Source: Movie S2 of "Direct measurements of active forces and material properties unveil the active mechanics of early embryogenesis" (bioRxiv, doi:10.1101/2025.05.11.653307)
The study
The authors press a fluorescent bead, glued to the end of a flexible fibre (a cantilever), onto the epithelium of living quail embryos cultured outside the egg. A motorised stage moves the base of the fibre, and its bending gives the in-plane force on the tissue. They film the tissue at the same time to measure its material properties.

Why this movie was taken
It is an example of the short-time force-controlled assay. A feedback loop adjusts the stage to hold the force at 365 nN (for 1000 s in this assay), then at 0 nN for a relaxation phase. The embryo was collected at stage XI; no drug treatment is mentioned. Gray: cell outlines, membrane-bound GFP (memGFP) according to the matching figure. Cyan: the bead, about 250 µm wide and coated with a tissue adhesive. Single panel, confocal. The printed clock runs from 0.0 to 29.5 min, about 0.5 min per movie frame; the paper gives 2 s between acquired frames for this assay. Scale bar 100 µm. The moment of force release is not labelled.

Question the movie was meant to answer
How do the bead and the surrounding tissue behave over time while the force is applied and after it is set to zero?

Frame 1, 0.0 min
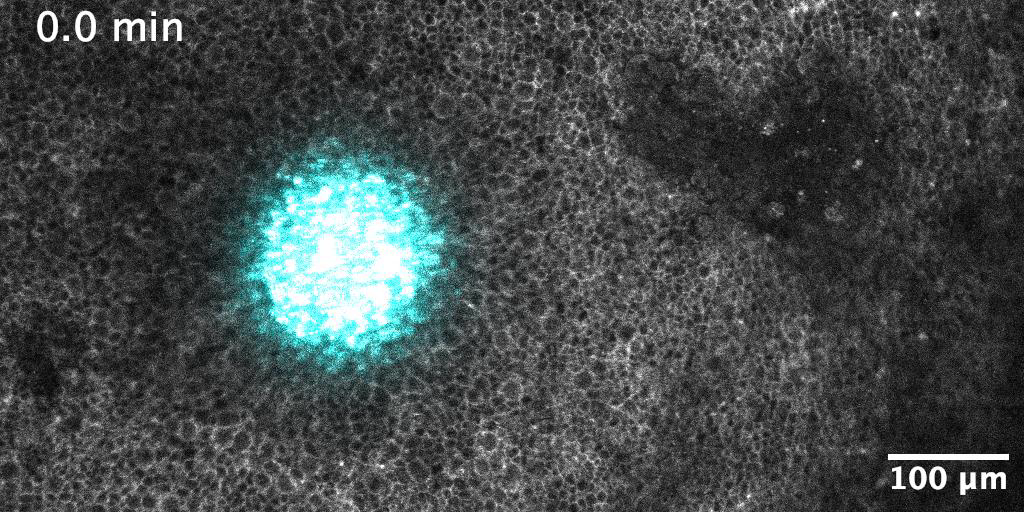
The tissue is the epiblast of a pre-streak quail embryo, an epithelial sheet whose cells are joined by adherens junctions and carry a contractile actomyosin cortex. In avian embryos these junctions transmit tension across the sheet, while division and neighbour exchange let it remodel and flow at gastrulation. Such a tissue can store a load elastically in stretched cortices and junctions, or dissipate it as cortex turns over and cells rearrange. Holding the force constant and then removing it separates the two: recoverable displacement reports elastic storage, and what remains reports viscous or plastic change, though the embryo's own movements may add to either.

At the start, memGFP outlines a continuous, closely packed mosaic of small polygonal cells, roughly 10 µm across, with no tear or obvious stretching beside the bead. A few larger, rounder profiles are probably cells rounding for mitosis. The adhesive bead covers many cells, so its load should be shared across a patch rather than fall on single junctions. Outlines dim around it, perhaps because the bead shades the cells or pushes them out of the focal plane, and the dark patch farther away is probably also out of focus. One frame cannot show whether the force is already acting; this is the reference configuration.

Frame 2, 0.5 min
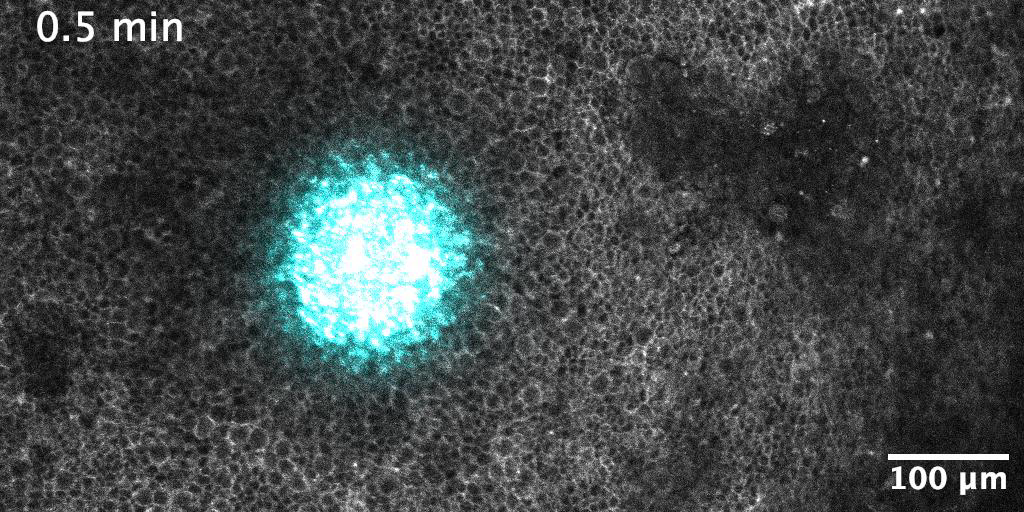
The epiblast is now yielding to the applied force. The bead and the cells around it have shifted together by about 23 µm, roughly two cell diameters, in half a minute. A bright membrane spot just ahead of the bead moves about 21 µm, almost as far as the bead itself, so the adhesive is gripping the sheet rather than sliding over it. Cells beside the bead, about 150 µm from its centre, move only about half as far. Straight ahead, cells still move about 10 µm at 330 µm from the centre and 7 µm at 430 µm. The load therefore spreads through many cell junctions and fades only gradually with distance.

The sheet also moves sideways: cells ahead of the bead spread apart while cells behind draw together, so tissue is compressed along the path ahead and stretched along it behind. No tear opens behind the bead, and the visible mosaic stays continuous. Division or widespread neighbour exchange would probably be too slow to produce this step, so much of it is probably elastic strain, with cortex turnover perhaps already dissipating stress. Only release can show how much is recoverable.

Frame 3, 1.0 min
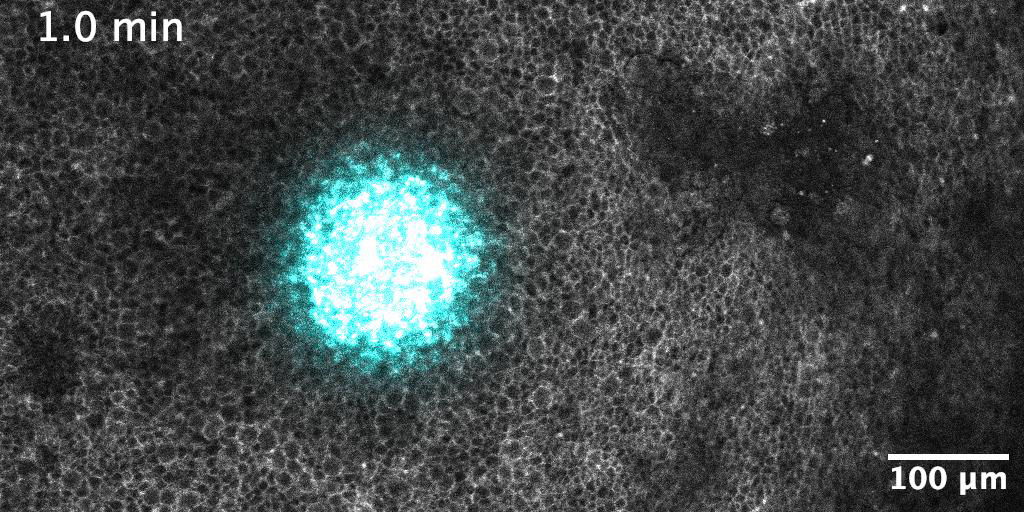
The epiblast keeps yielding under load, but more slowly: the bead advances another 10–11 µm, about one cell diameter and a little under half the previous step. If the feedback has already reached its set force, this is creep. Stretched junctions and cortices would take up the fast elastic part first, and slower yielding would follow as actomyosin networks slip and turn over. The feedback settling could also shape this early curve, so two steps cannot separate the two.

The load travels through the sheet as before. The bright membrane spot just ahead moves about 11 µm, so the adhesive still grips. Cells beside the bead, some 160 µm from its centre, move about 7 µm, and cells 330–430 µm straight ahead move about 5–6 µm, already about half the bead's step. This gradient implies that cells ahead of the bead are being further compressed, over a long distance. The visible mosaic stays continuous, and no tear or neighbour exchange is resolved.

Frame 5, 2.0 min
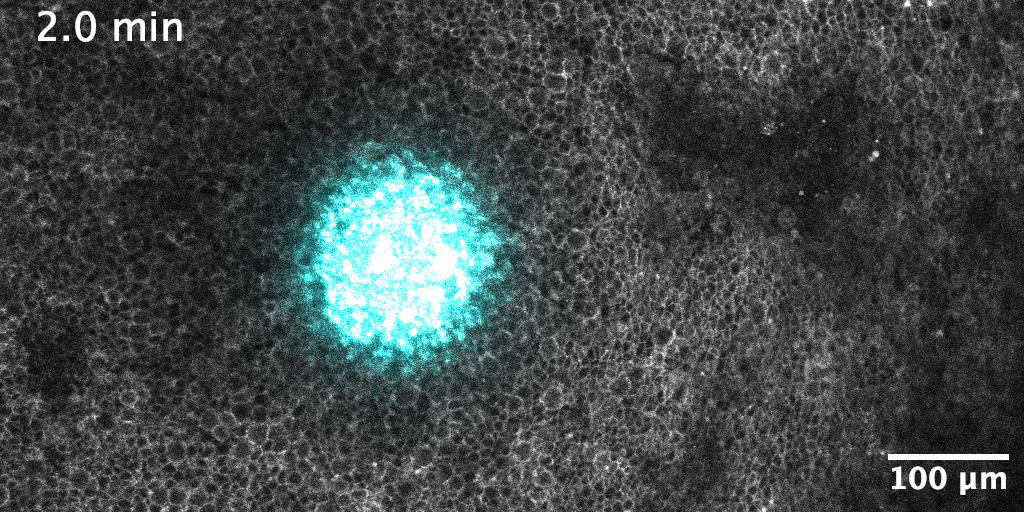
The epiblast is still creeping under load, and its yielding keeps slowing. The bead advances about 12 µm over this full minute, little more than it covered in the preceding half minute, and a little more of that falls in the first half. Total displacement is now about 45 µm, several cell diameters. If the force is steady by now, this decelerating curve fits a network whose elastic elements are nearing their limit while actomyosin turnover and filament slippage probably release stress more gradually. A residual feedback transient remains possible.

The sheet still carries the load as a connected tissue over long range: a large rounded cell ahead and to one side of the bead moves about 9–10 µm, and cells 330–430 µm straight ahead still move about 5–7 µm. A few bright specks over the dark patch do not move at all, so they probably lie outside the epiblast layer. MemGFP outlines stay continuous beside and behind the bead, with no tear. No neighbour exchange is resolved, so slow flow by rearrangement is not established.

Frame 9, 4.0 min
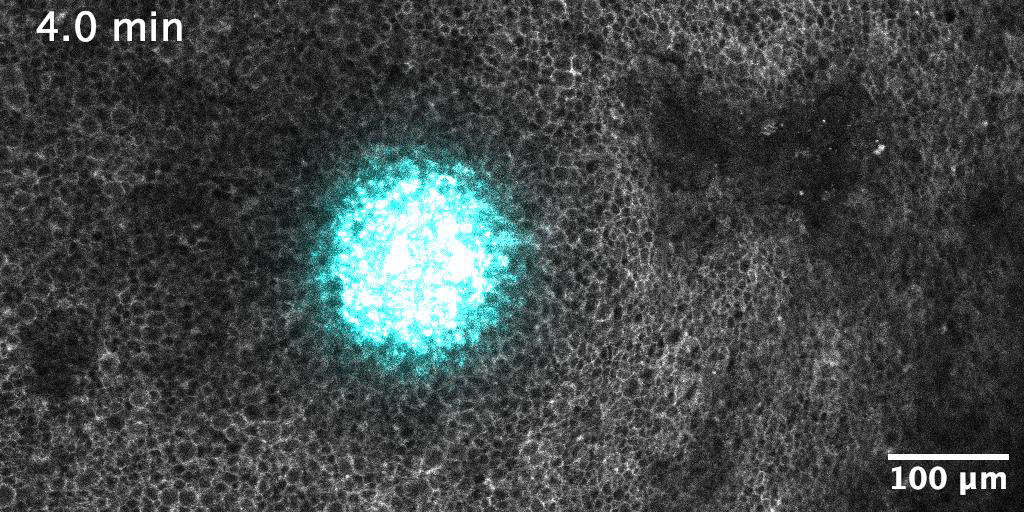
The epiblast is still creeping under load, at roughly half its former rate. The bead advances about 14 µm over these two minutes, taking its total displacement to nearly 60 µm. The advance is uneven, only 1.5–3 µm per half minute until 3.5 min and then nearly 7 µm in the last one. A purely elastic sheet under steady force would have stopped by now, so a dissipative process, probably actomyosin and junctional turnover, is likely setting the slow pace, while the late surge could be a feedback correction.

One cell also divides under load. The large rounded cell ahead and to one side of the bead elongates by 3.0 min and is pinched into two daughters by 4.0 min, while travelling about 10 µm with its neighbours. Division changes the local pattern of contacts, and in the chick epiblast it is thought to keep the sheet fluid (PMC7511600), but one event cannot explain the bead's advance.

Deformation remains graded: cells about 200 µm straight ahead move about 10 µm, and those 330–430 µm ahead about 4–7 µm, part of which could be the embryo's own motion. The mosaic shows no tear, and no neighbour exchange is identified.

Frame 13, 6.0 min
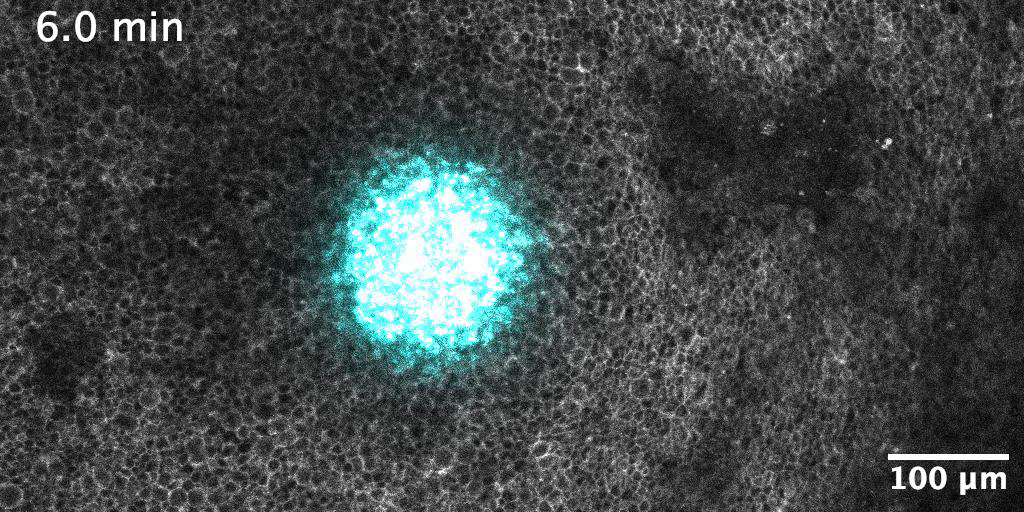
The epiblast is still creeping under load, and its rate is falling only gently. The bead moves about 12–13 µm in these two minutes, against about 14 µm in the previous two, taking its total displacement to about 72 µm. Half of that comes in the first half minute and little between 5.0 and 5.5 min. The small difference in average pace suggests the sheet may be approaching steady, fluid-like yielding. Actomyosin and junctional turnover would probably sustain it, though a slow viscoelastic element still filling could look the same.

The sheet remains mechanically coupled. Cells roughly 200 µm ahead of the bead move about 9 µm and cells a similar distance to the side about 6–8 µm, and the two new daughter cells travel with them, still side by side. Farther ahead, one bright cluster moves about 7 µm, matching the outlined cells around it, so it is probably carried by the epiblast. Specks over the dark patch stay put and probably sit on another layer. The visible mosaic shows no tear, and no neighbour exchange is identified.

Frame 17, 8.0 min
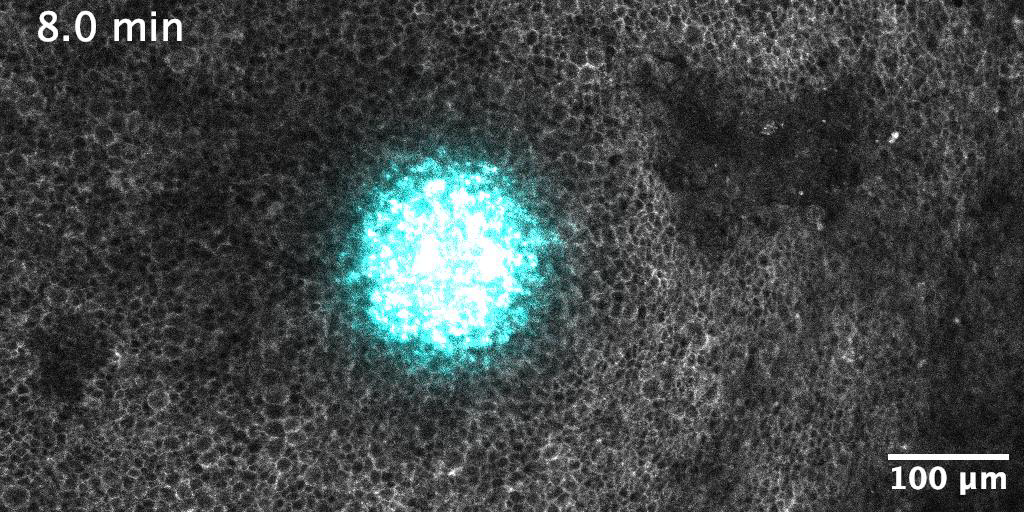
The epiblast is still creeping, and its yielding no longer slows measurably. The bead advances about 13 µm in these two minutes, much as in the previous two, for a total of roughly 85 µm. The motion is uneven, faster in the first minute and stalled around 7.5 min, which may reflect feedback adjustments. Near-constant average creep favours fluid-like dissipation, probably actomyosin and junctional turnover, over an elastic limit, although a very slow viscoelastic element would fit too.

The sheet moves with the bead: cells roughly 200 µm to either side shift about 6–9 µm. A spot some 280 µm behind and marks several hundred micrometres ahead also move about 5–7 µm, so some of the bead's travel may be the embryo's own tissue movement, or long-range flow driven by the load. The stationary specks over the dark patch argue against whole-field drift. MemGFP outlines show no tear, and neighbour exchange remains unresolved.

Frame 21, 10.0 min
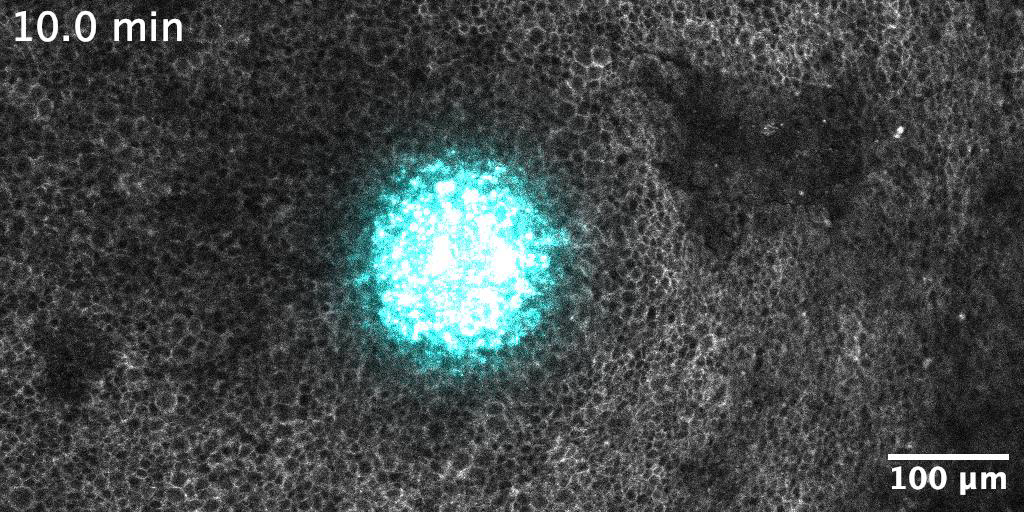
The epiblast is still creeping under load, and its yielding may have slowed slightly again. The bead advances about 10 µm over these two minutes, against about 13 µm in the previous two, taking its total displacement to roughly 95 µm. Half-minute steps vary from about 1 to 3.5 µm, so the change in pace is modest beside the unevenness. The earlier case for constant creep is therefore a little weaker: fluid-like dissipation still fits, but so does a slow viscoelastic element still filling.

The sheet still carries part of this motion. Cells about 130 µm straight ahead move nearly as far as the bead, those farther to the side and several hundred micrometres ahead about 3–6 µm, while specks over the dark patch stay put. Widespread tissue movement, driven by the load or by the embryo itself, could thus make up part of the bead's travel. No recoil appears, so nothing suggests release yet. No tear or neighbour exchange is resolved.

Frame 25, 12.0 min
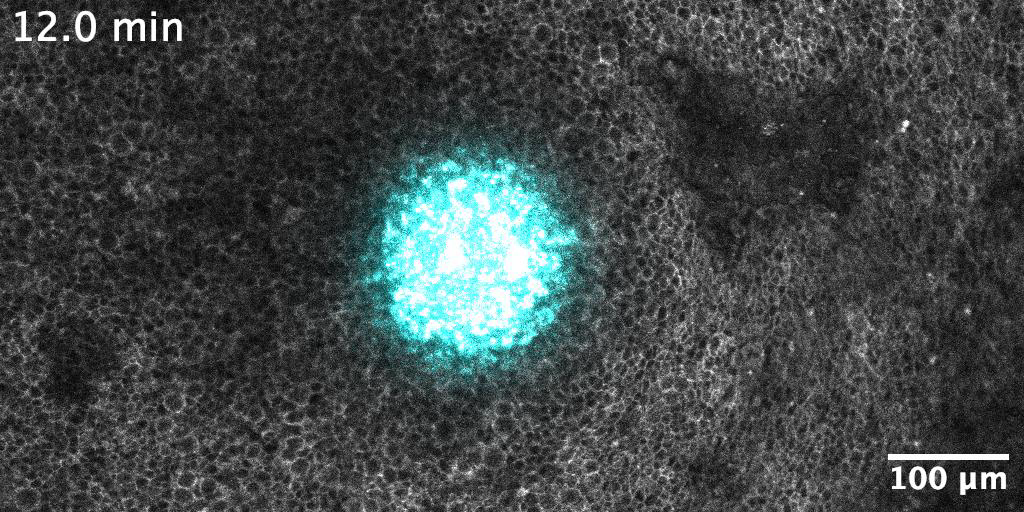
The epiblast is still creeping under load, and the slight slowing suggested last time has not continued. The bead advances about 11 µm over these two minutes, against about 10 µm in the previous two, for a total of roughly 105 µm. This near-constant pace of about 5 µm/min tips the balance back toward fluid-like yielding, probably sustained by actomyosin and junctional turnover, although a very slow viscoelastic element is not excluded.

A large rounded cell to one side moves about 7 µm, and bright marks several hundred micrometres ahead move 5–7 µm, partly sideways to the bead's path. Near the bead, some sideways motion is expected from the load itself, which spreads cells apart ahead and draws them together behind. Cells far ahead and directly in line with the bead also shift about 3 µm sideways, however, which a straight push would not produce, so the embryo's own movement probably contributes. Specks over the dark patch stay put while its nearby edge shifts with the surrounding cells, supporting the idea that they lie on another layer. No tear, recoil or neighbour exchange is seen, so there is no sign of release.

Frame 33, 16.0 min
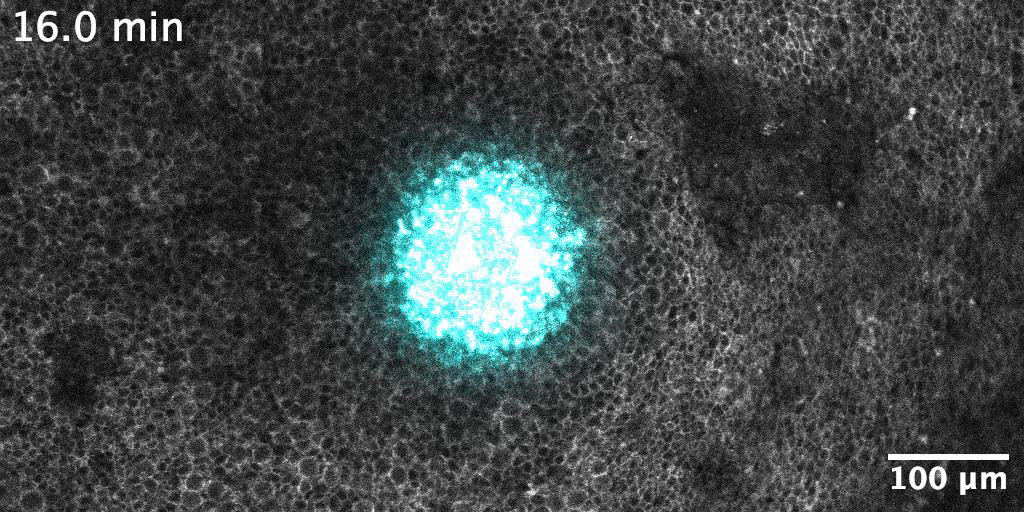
The epiblast is still yielding, but at about half its recent pace: the bead advances about 10 µm over these four minutes, for a total near 115 µm. The advance is uneven, about 4 µm by 14.5 min and 5–6 µm in the last minute and a half. That weakens the last note's case for steady fluid-like creep. Slow viscoelastic stretching nearing its limit could explain the lower average, but not the later pickup, which may reflect the embryo's own movements or feedback adjustments.

Intrinsic movement looks substantial. A bright pair of specks far ahead shifts about 12 µm, mostly sideways to the bead's path, and the outlined cells around it do much the same, while cells behind the bead drift the opposite way and most specks over the dark patch stay put. This probably reflects tissue flow rather than whole-field drift. A rounded cell about 300 µm behind the bead elongates at 13.5–14.0 min and is two cells by 15.5 min, so the loaded sheet keeps dividing. Two large rounded cells beside the bead remain rounded, probably entering mitosis. No tear or recoil appears, so there is no sign of release yet.

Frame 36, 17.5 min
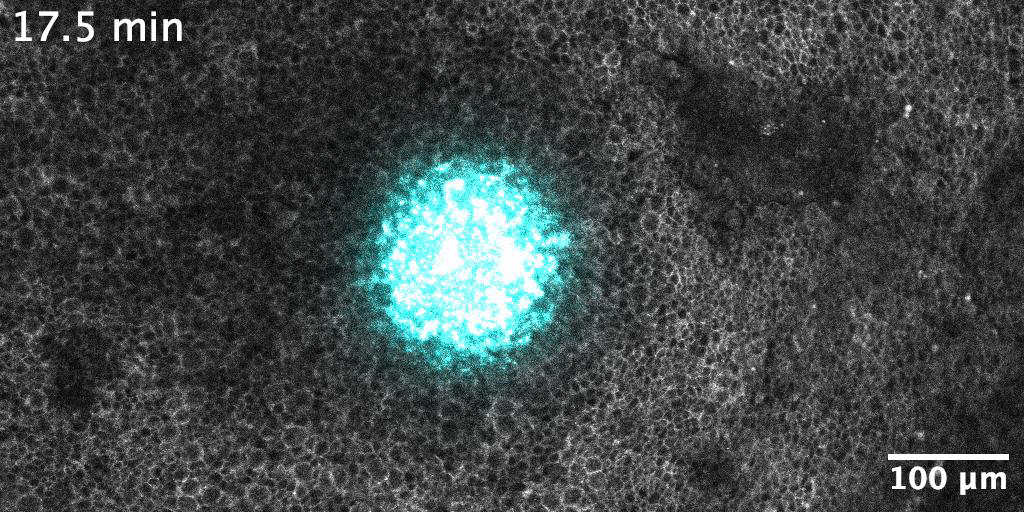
The epiblast is now recoiling, so the force has almost certainly been released. After edging forward about 3 µm by 16.5 min, to its farthest point near 118 µm, the bead reverses, springing back about 11 µm by 17.0 min and another 5 µm by 17.5 min. The unlabelled turning point matches the end of a 1000 s load (16.7 min). Elastic energy stored in stretched cortices and junctions probably drives the return, slowed by friction within the tissue.

The cells recoil as a connected sheet. Cells about 130 µm straight ahead of and behind the bead return some 13 µm, and a rounded cell at a similar distance to the side returns about 8 µm, roughly half the bead's recoil. Near the bead the sideways spread also reverses: cells ahead draw back together and cells behind part again. Distant marks return only 3–5 µm, and some keep moving sideways as before, probably tissue flow, while specks over the dark patch hardly move. Only about 14% of the displacement is recovered so far. This favours substantial dissipation during the long creep, probably by actomyosin and junctional turnover, but the recoil has not levelled off. No tear appears, and neighbour exchange remains unresolved.

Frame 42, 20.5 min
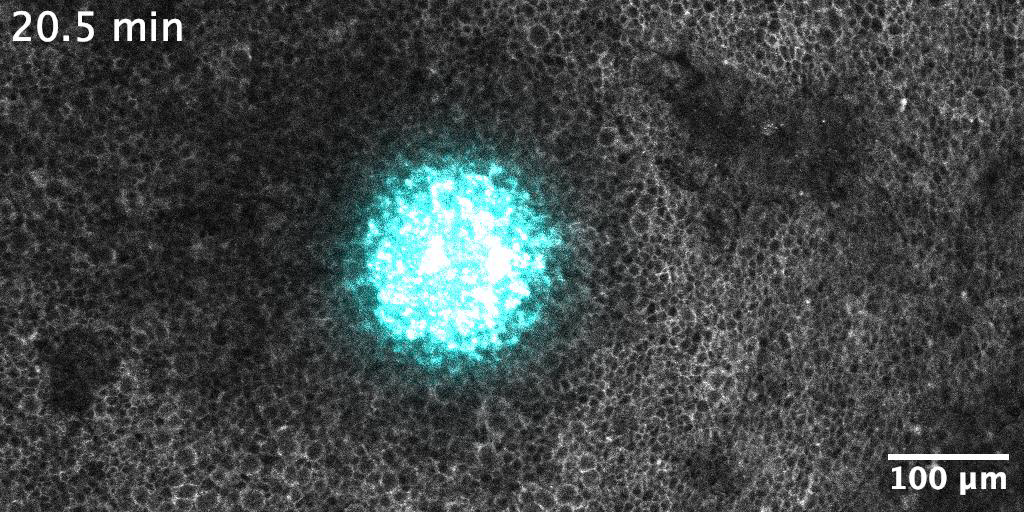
The epiblast has passed from fast recoil into slow relaxation. The bead springs back about 6 µm by 18.5 min, moves only about 2 µm in the next minute, then returns another 3 µm. The total return is about 27 µm, roughly a quarter of the displacement at release. The quick part is probably elastic strain held in cortices and junctions. The slow tail would be the same network relaxing against internal friction, so the modest recovery strengthens the case that the long creep was mostly dissipative, probably through actomyosin and junctional turnover, with some contribution from embryo movement.

The junctions still transmit the recoil: cells about 130 µm ahead of or behind the bead return about 9–10 µm, nearly as far as the bead over these three minutes, falling to about 5 µm at 270 µm ahead. A bright pair of specks far ahead continues about 5–6 µm, mostly sideways to the bead's path, while specks over the dark patch stay put. Sideways motion persisting without load supports intrinsic tissue flow, which makes the tail an imperfect measure of passive recovery. No tear appears, and neighbour exchange remains unresolved.

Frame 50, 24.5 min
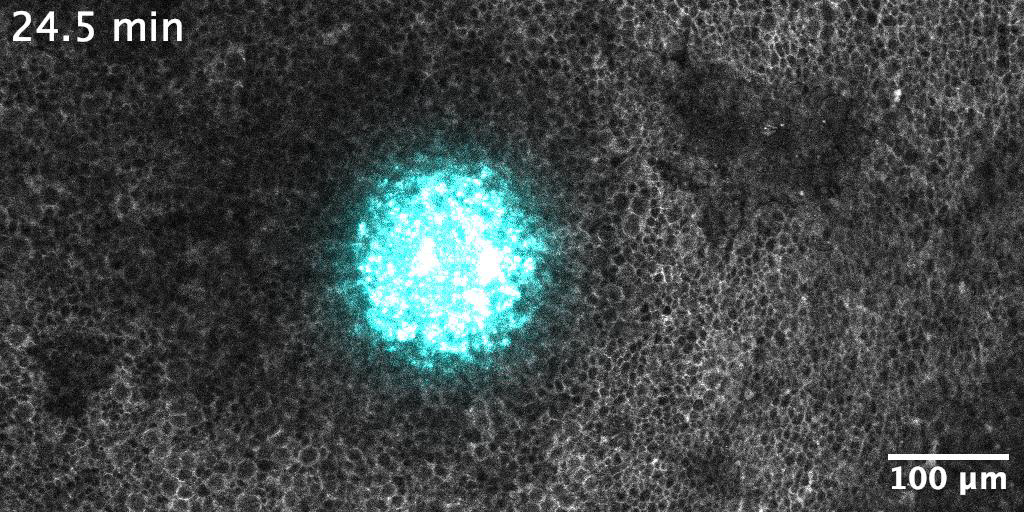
The epiblast is still relaxing slowly at zero force. The bead returns another 8 µm over these four minutes, unevenly and with a near-pause between 21 and 22 min. Total return is roughly 35 µm, about 30% of the displacement at release. The earlier quarter therefore underestimated eventual recovery, though most of the displacement still remains, consistent with strong dissipation during creep. The slow tail could be residual strain in junctions and cortices relaxing against internal friction.

The sheet is also dividing as it relaxes. Three neighbouring rounded cells about 130–160 µm to one side of the bead each become two, one by about 22.5 min and the others by about 23.0 and 24.0 min. Such divisions remake local contacts while the strain relaxes, though they do not show what sets the bead's pace.

Intrinsic movement could account for much of this tail. The bright pair of specks far ahead shifts about 8–9 µm, sideways as before and also backward along the bead's path, while cells behind the bead drift sideways in the opposite direction and specks over the dark patch stay put. The bead's return therefore cannot all be read as elastic recovery. MemGFP shows no clear tear, and no neighbour exchange is identified.

